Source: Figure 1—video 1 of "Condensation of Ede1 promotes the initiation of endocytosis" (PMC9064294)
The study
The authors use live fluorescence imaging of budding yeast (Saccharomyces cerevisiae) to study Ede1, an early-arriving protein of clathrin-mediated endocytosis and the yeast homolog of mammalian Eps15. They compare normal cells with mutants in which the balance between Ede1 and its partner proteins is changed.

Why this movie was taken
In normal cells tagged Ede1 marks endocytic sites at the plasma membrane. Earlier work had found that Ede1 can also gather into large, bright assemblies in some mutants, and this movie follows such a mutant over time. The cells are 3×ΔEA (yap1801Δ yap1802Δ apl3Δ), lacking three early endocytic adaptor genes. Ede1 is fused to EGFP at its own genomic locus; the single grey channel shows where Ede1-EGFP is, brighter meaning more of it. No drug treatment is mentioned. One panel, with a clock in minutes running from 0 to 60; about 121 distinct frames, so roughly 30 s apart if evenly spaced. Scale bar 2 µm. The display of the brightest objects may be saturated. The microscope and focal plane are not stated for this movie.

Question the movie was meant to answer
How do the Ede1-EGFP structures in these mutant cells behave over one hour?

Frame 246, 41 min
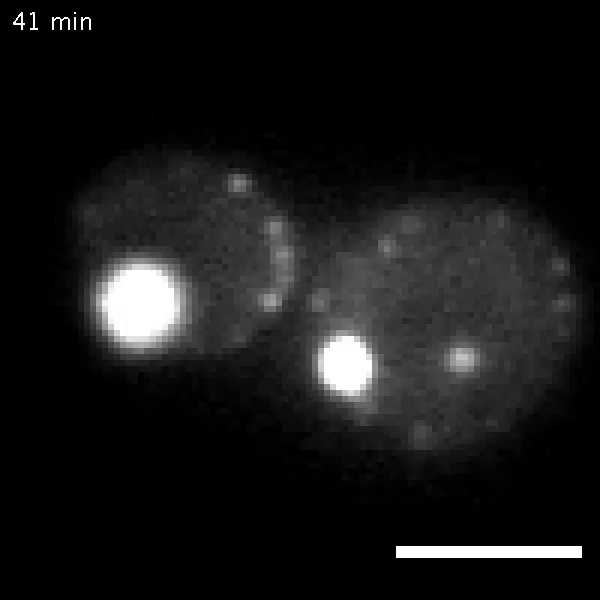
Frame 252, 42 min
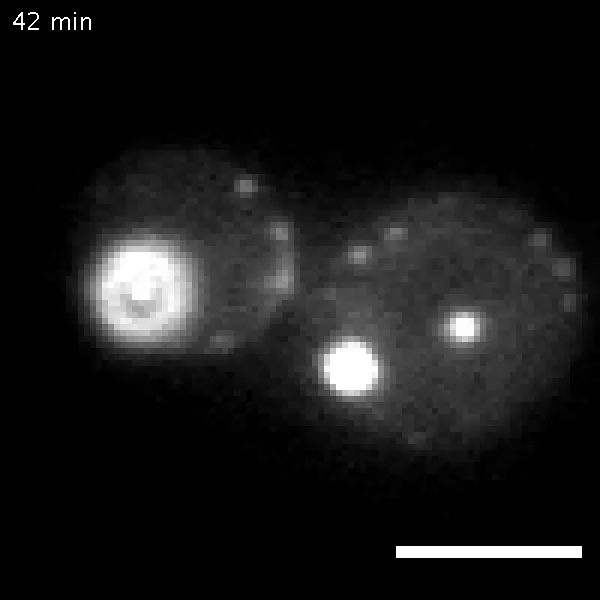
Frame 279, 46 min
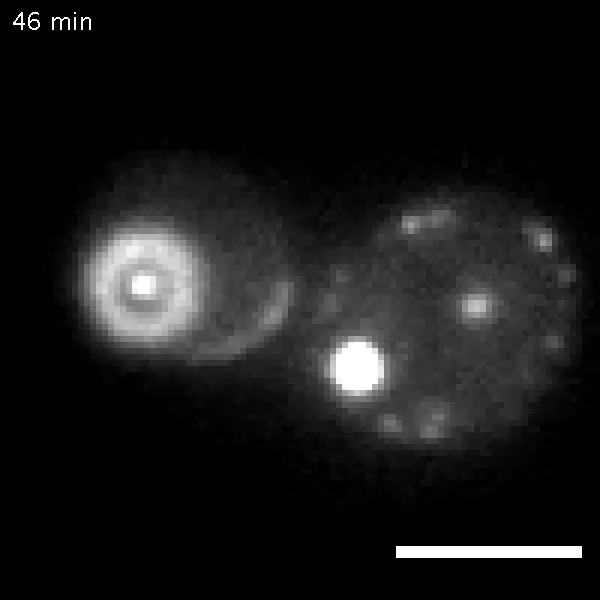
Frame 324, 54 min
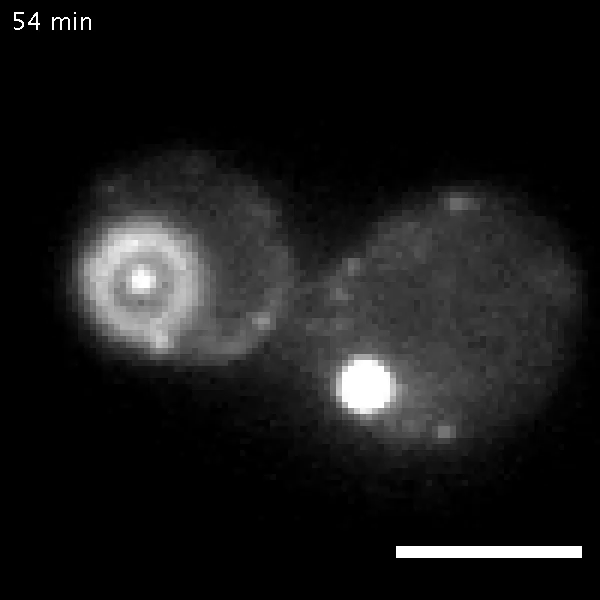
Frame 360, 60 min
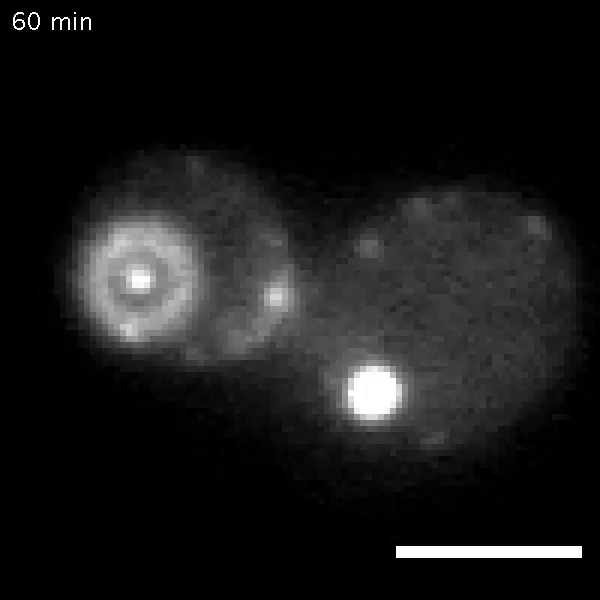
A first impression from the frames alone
Brief doublet that becomes one round body again: fission and re-fusion, or a late merger. Seen: single round bodies at 56 and 58 min in the sheets. The notes record a body with two saturated lobes at 57 min, an image not in these sheets. Inference: the body may be pinched and re-fuse, possibly by force from an actin patch as the notes describe for this mutant, or a neighbour may touch and merge. A rigid aggregate would be unlikely to restore roundness so quickly.

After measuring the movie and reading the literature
Two-lobed yeast protein droplet becomes one again
A bright droplet of an endocytosis protein in one yeast cell looks two-lobed in a single image out of 121 and is one body again within a minute; a small droplet that had come to lie beside it may have merged, and the paper already reports such splitting and joining.

The tests that would decide the cause cannot be run on this file: unclipped intensity, depth stacks, images every second or two, and an actin marker. What follows rests on one event in one cell.

Cells lacking three early adaptors gather surplus Ede1 into large bright bodies. The first reader noted that the large body in the bigger cell looked double near 57 min and then single again. That is real. The file holds 121 images about 30 s apart, and 1 of 121, at about 57.5 min, shows two touching lobes; its neighbours show one body. Aspect ratio goes 1.00, 2.02, 1.14 and no other image exceeds 1.28. The lobes are about 0.48 um apart, the smaller holding roughly 30% of the fitted light. Other spots are not doubled. Only the bright core re-rounds; the dimmer outline is still irregular a minute or so later (1.43 at frame 355).

The cause is open. A second, smaller body had been in this cell since about 32 min. Near 53 min it reached the large one and was not found as a separate bright peak again. A dim glow then lay on that side until 57 min, stronger than before contact or after the doublet (95 against 68 and 71 grey levels), and the second lobe appeared there. I infer that the small body lay beside the large one, mostly out of focus, and merged (about 50%). Several results weaken this. With time order kept, the glow reaches only p about 0.03-0.05. Similar asymmetry occurs earlier when the companion was nearby and separate. It came close at frames 238-244 without fusing. Neither flux nor core area shows a gain.

Pinching and re-fusion remains possible (about 27%): in Figure 4-video 1, 1 of 3 tracked bodies does this for about 10 s with Abp1 present, short enough to fit between two images here. Passage in depth without fusion takes about 18%, artefact about 5%. The first reader's argument that a rigid aggregate would not re-round so fast is not secure, since a body leaving focus would look the same.

Whichever is right, the biology is in print. The source paper states apparent fission and fusion, shows both in Figure 1C, and captions fission and subsequent fusion with Abp1 in Figure 4-video 1. What remains is one possible docking before merger, too weak to claim.

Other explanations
(1) Fission of the large body and re-fusion, possibly actin-driven, about 27%. For: 1 of 3 condensates in Figure 4-video 1 does this with Abp1 present, and the left lobe at frame 346 (584k) is below every preceding single-body fit from 316 on (633k or more), as if material had left it. Against: a nearby companion is an adequate source of the lobe. Not testable here: no actin channel, and 30 s sampling shows neither the split nor the rejoining.
(2) A companion crossing or leaving in depth with no fusion, about 18%. For: focus wanders, out-of-focus rings surround the other cell's body, no flux gain was measured, and the companion came close earlier (frames 238-244) without fusing. Against: no companion-bright peak reappears in the cell in frames 349-361, though that is only five samples.
(3) Exposure motion, compression, spliced or repeated frames, about 5%. Against: lobes of unequal brightness, other spots sharp, regular frame changes.

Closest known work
Nearest: PMC9064294, the source paper (opened; figures 17, 18). Same strain and tag; reports fusion, fission, and fission followed by fusion with Abp1. What is left as new is only this single event and the possible docking before it.
PMC11821514 (opened): Ede1-dependent endocytic protein deposits as phase-separated autophagy cargo; the coalescence in the passages read is of Atg11 droplets and initiation hubs.
PMC13615978 (opened): Ent5 and Sla2 condensates; droplet fusion in vitro; cites Ede1 condensates.
PMC10792233, PMC4299599, PMC11451990 (search abstracts only): Ede1 phase separation, oligomerisation and recruitment.
PMC13039813, PMC11009352 (search abstracts only): actin shaping VASP-type droplets, a different system.

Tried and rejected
Flux conservation from fits ignoring clipped pixels: scatter is as large as the expected 248k change. Core area before and after: 0.236 and 0.236 um2 at threshold 200, no gain (frames 325-343 and 349-361). The strong rank-test p values were rejected as the measure of evidence in favour of the circular-shift test (1-2 of 37). A solidity cutoff of 0.95 flagged every frame because of blocky pixels, so aspect ratio was used. The first shape script failed and was repeated. Positive control: the doublet measure finds the split in Figure 4-video 1.

